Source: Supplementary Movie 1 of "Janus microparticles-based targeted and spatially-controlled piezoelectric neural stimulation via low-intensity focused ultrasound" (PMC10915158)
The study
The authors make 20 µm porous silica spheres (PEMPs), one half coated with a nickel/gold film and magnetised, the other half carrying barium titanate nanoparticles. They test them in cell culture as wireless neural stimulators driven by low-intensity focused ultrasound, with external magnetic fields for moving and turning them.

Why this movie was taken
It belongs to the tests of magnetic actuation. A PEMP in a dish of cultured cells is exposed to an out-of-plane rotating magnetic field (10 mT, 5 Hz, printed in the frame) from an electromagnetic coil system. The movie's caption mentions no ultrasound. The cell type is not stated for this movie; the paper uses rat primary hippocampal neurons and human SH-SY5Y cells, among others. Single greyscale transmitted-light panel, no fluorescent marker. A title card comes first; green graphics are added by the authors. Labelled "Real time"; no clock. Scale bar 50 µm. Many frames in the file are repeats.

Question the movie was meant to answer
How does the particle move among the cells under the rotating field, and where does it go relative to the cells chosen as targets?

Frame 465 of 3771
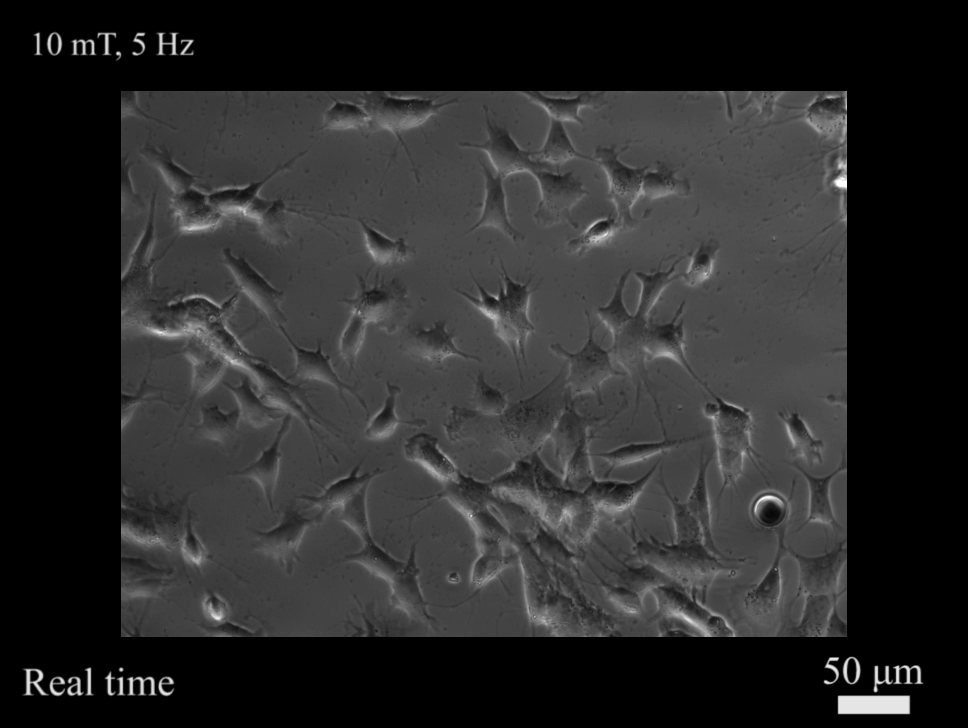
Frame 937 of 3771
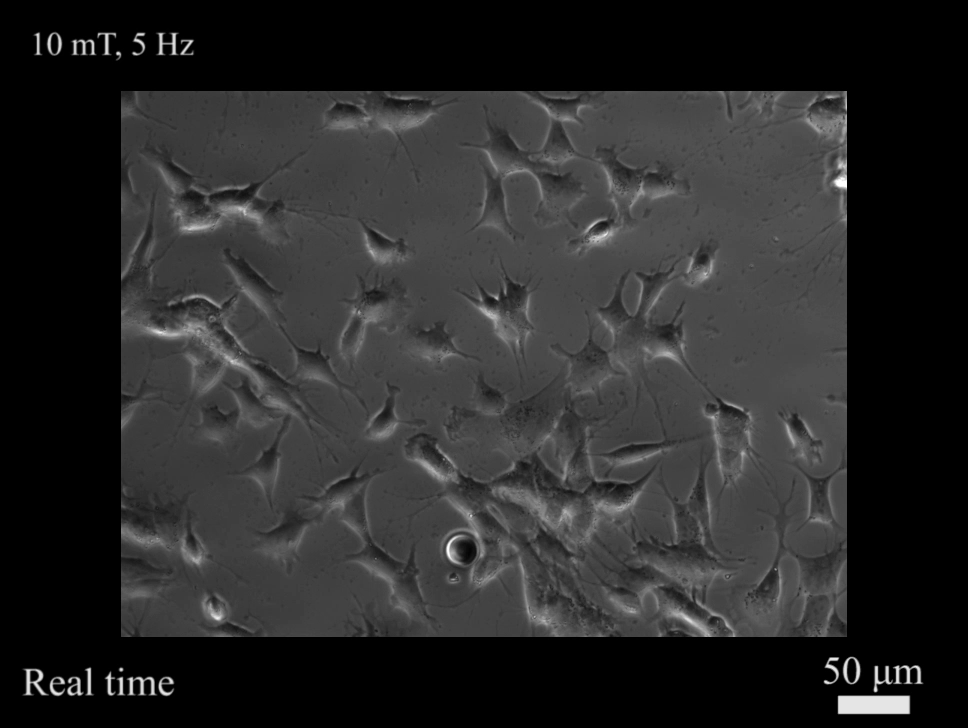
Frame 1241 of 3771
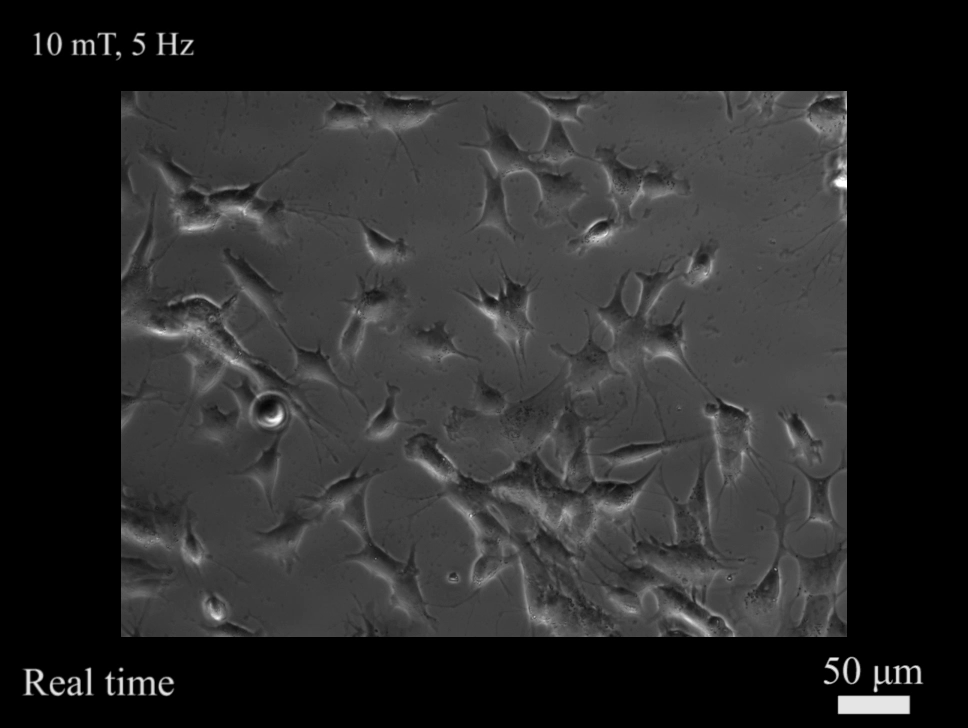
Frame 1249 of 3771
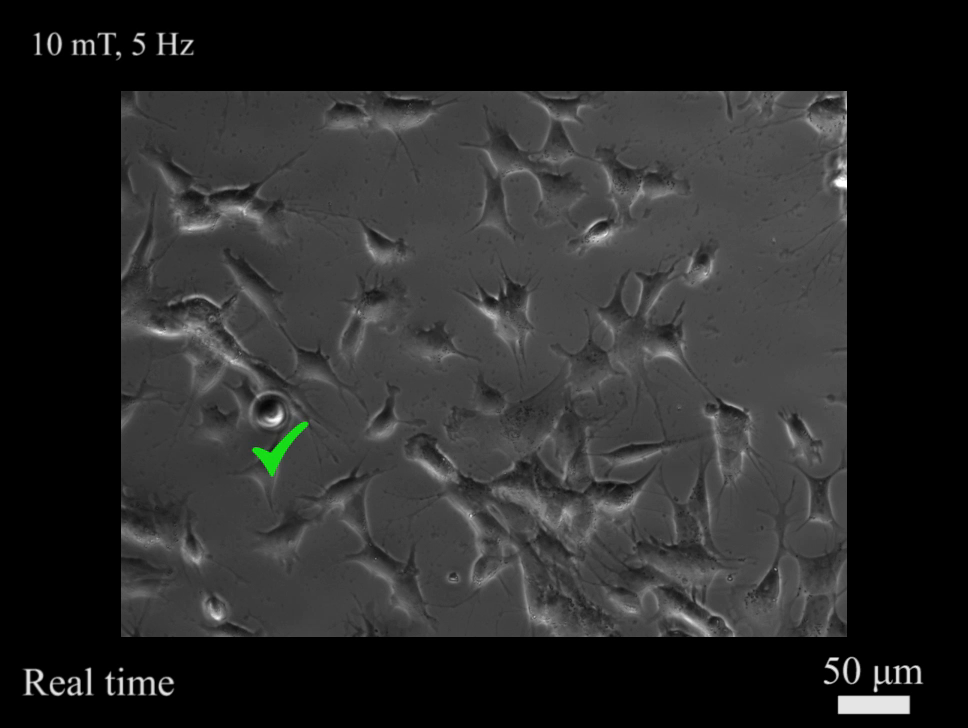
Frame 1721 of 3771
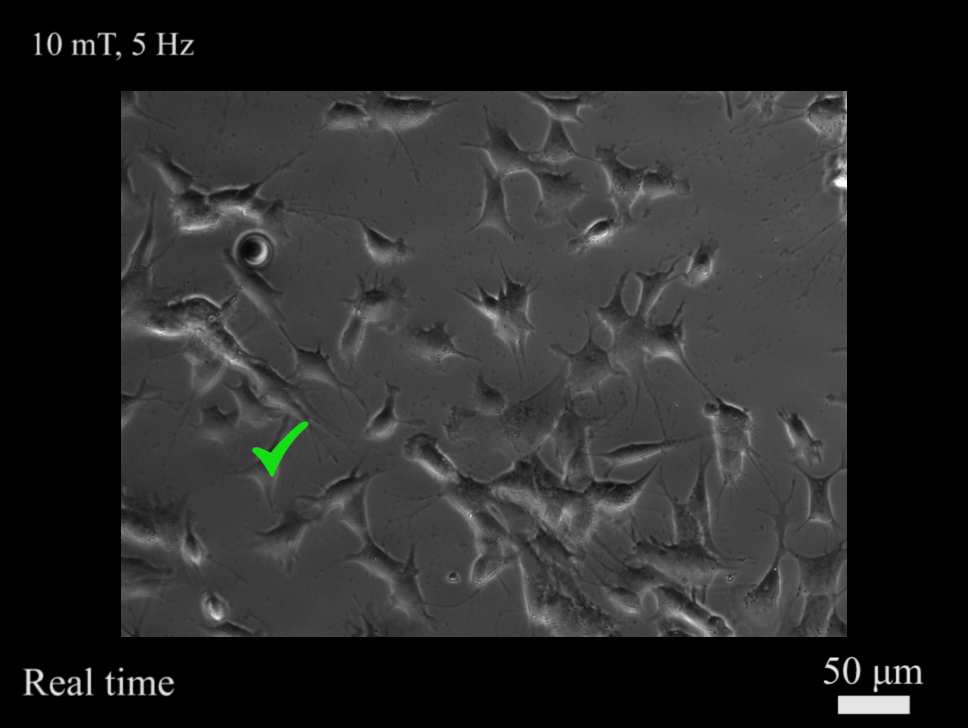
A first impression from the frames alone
The cells are almost too still: is this a fully active culture?. Seen: between the first live frames and the last, roughly 55 s if the file runs at 60 frames per second, spiky processes and spread edges keep the same outlines. The notes put the shift of cell detail near 0.1 µm, both on and off the route. Known: filopodia and ruffling edges of warm, active cells commonly move by about a micrometre or more per minute. Inference: the spikes are probably stable retraction fibres or anchored processes, or the culture is cool, quiescent or even fixed. A cold or fixed culture would weaken the notes' reading that soft living cells tolerate the roller, because stiffened cells would keep their shape trivially.

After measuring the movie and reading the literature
Cells under the roller look strangely still
Over 55 seconds the cells away from the particle's route keep their shape and most granules inside them show no clear movement of their own, while two loose specks jiggle by micrometres, so the cells may have been fixed, cold or very quiet, and the paper does not say which.

No live or fixed dish filmed the same way exists, the raw recording is not available, and my codec control was not matched to the file. The cause of the stillness is therefore untested.

The stillness itself is real off the particle's route. The 5 Hz rotation appears where it should for 60 frames per second in all 5 windows with a travelling particle, so the movie lasts about 55 s of real time. After removing a slow slide of about 0.8 µm, 272 textured patches shift by a median of 0.12 µm in 42 s, 99% of them by 0.40 µm or less. Cells under the route were masked.

Still outlines prove little, because spread cells can hold their shape for a minute. Granules say more: in living fibroblasts vesicles wander and sometimes run at 500-700 nm/s. Here about 120 of 736 granules were tested. After removing a smooth trend, most show no irregular motion; injected jiggle of 0.1 µm per 0.93 s would have put 97% of them above the real 90th percentile, 0.05 µm 68%, 0.02 µm only 28%. Most change in cells is one ramp, 85% of variance, with falling contrast, as defocus would give. Two loose specks jump about 1 µm per second, so motion can be seen.

Other measurements point the other way. Before trend removal, 101 of 512 smooth cell tracks ended more than 0.5 µm away, against 3 of 170 on bare dish. I think defocus and edges cause most of this, but did not prove it, and slow steady granule motion could hide in the removed trend. At least one sampled granule exceeds the bound. In my coarser encodes 0.1 µm jiggle was barely visible or lost. In Movie 2 the cell texture is equally flat, but about five residual patches were not inspected.

Fixed or dead cells are the best single reading, about even odds. Live but cool or quiet cells come next, then compression. Thermal jiggle in cytoplasm could be below my limit.

The paper does not address it. The locomotion methods give no cell type, temperature or fixation; the 34 °C record is for the patch-clamp chamber; Supplementary Fig. 21 shows only stills. Live-cell results elsewhere are not in question. It matters because the reply to a reviewer's question on damage names Videos 1 and 2. One line from the authors would settle it.

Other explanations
1) Live but cool or quiet cells: ~0.35. For: temperature of this movie not stated; thermal jiggle of granules caged in cytoplasm may be only tens of nanometres (general knowledge), below what I can exclude, since 0.02 µm steps were mostly undetectable and 0.05 µm reached only 68%; slow drift of 101 of 512 tracks would fit. Against: no directed runs stood out after trend removal.
2) Compression or coarse sampling hid normal granule motion: ~0.15. For: in my encodes even a static scene gave excess 0.46 (crf 23) and 1.21 (crf 30); 0.1 µm jiggle gave 0.54 and 1.14, so it was barely or not seen. Against: the file is cleaner than my encodes (noise 0.08 against 0.25-0.64); 0.2 µm was visible at crf 23 (0.73); the sub-pixel ramp and 2 jiggling specks survive.
3) Stable retraction fibres or anchored processes: explains still spikes, not still granules; compatible with rival 1 and included in its share.

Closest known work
Nearest opened: PMC6125338 (passages). Unlabelled vesicles tracked by DIC in live fibroblasts at 37 °C. Same: granules in transmitted light over ~30 s. Differs: live, 200 fps, 0.165 µm/px; I did not read its MSD values, so the expected size of non-directed motion is not quantified here. Left as new: only the application of this idea to these actuation movies.
PMC8020797 (passages opened): magnetic microrollers on cells and synthetic topographies, Janus rollers too; it concerns propulsion, and the passages read do not discuss organelle motion or fixation.
Not opened, listings only: PMC10290129, PMC9586970 (microroller mechanics); PMC8005914 (Doppler readout of intracellular dynamics). Searches found no fixed-cell roller test.

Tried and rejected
(a) Puncta tracking as proof of live organelles: set aside, not refuted. Of the 10 largest movers viewed, most look like edges or static spots by eye; one or two small granules (near y316 x375 and y331 x395) may really shift. (b) Texture decorrelation above the static null: real, grows faster than linearly with lag, as a ramp would, but slower than a pure ramp. (c) Slow or fast playback: excluded by the 5 Hz alias. (d) Frozen video: excluded by rolling particle and 2 jiggling specks. (e) Largest residual in the cell mask (484, 330) lies on a small round body, not a spread cell. (f) Codec control: not matched and partly against me. Withdrawn from my first version: 'by eye' stillness in Movie 2 and the wider claim about both movies.

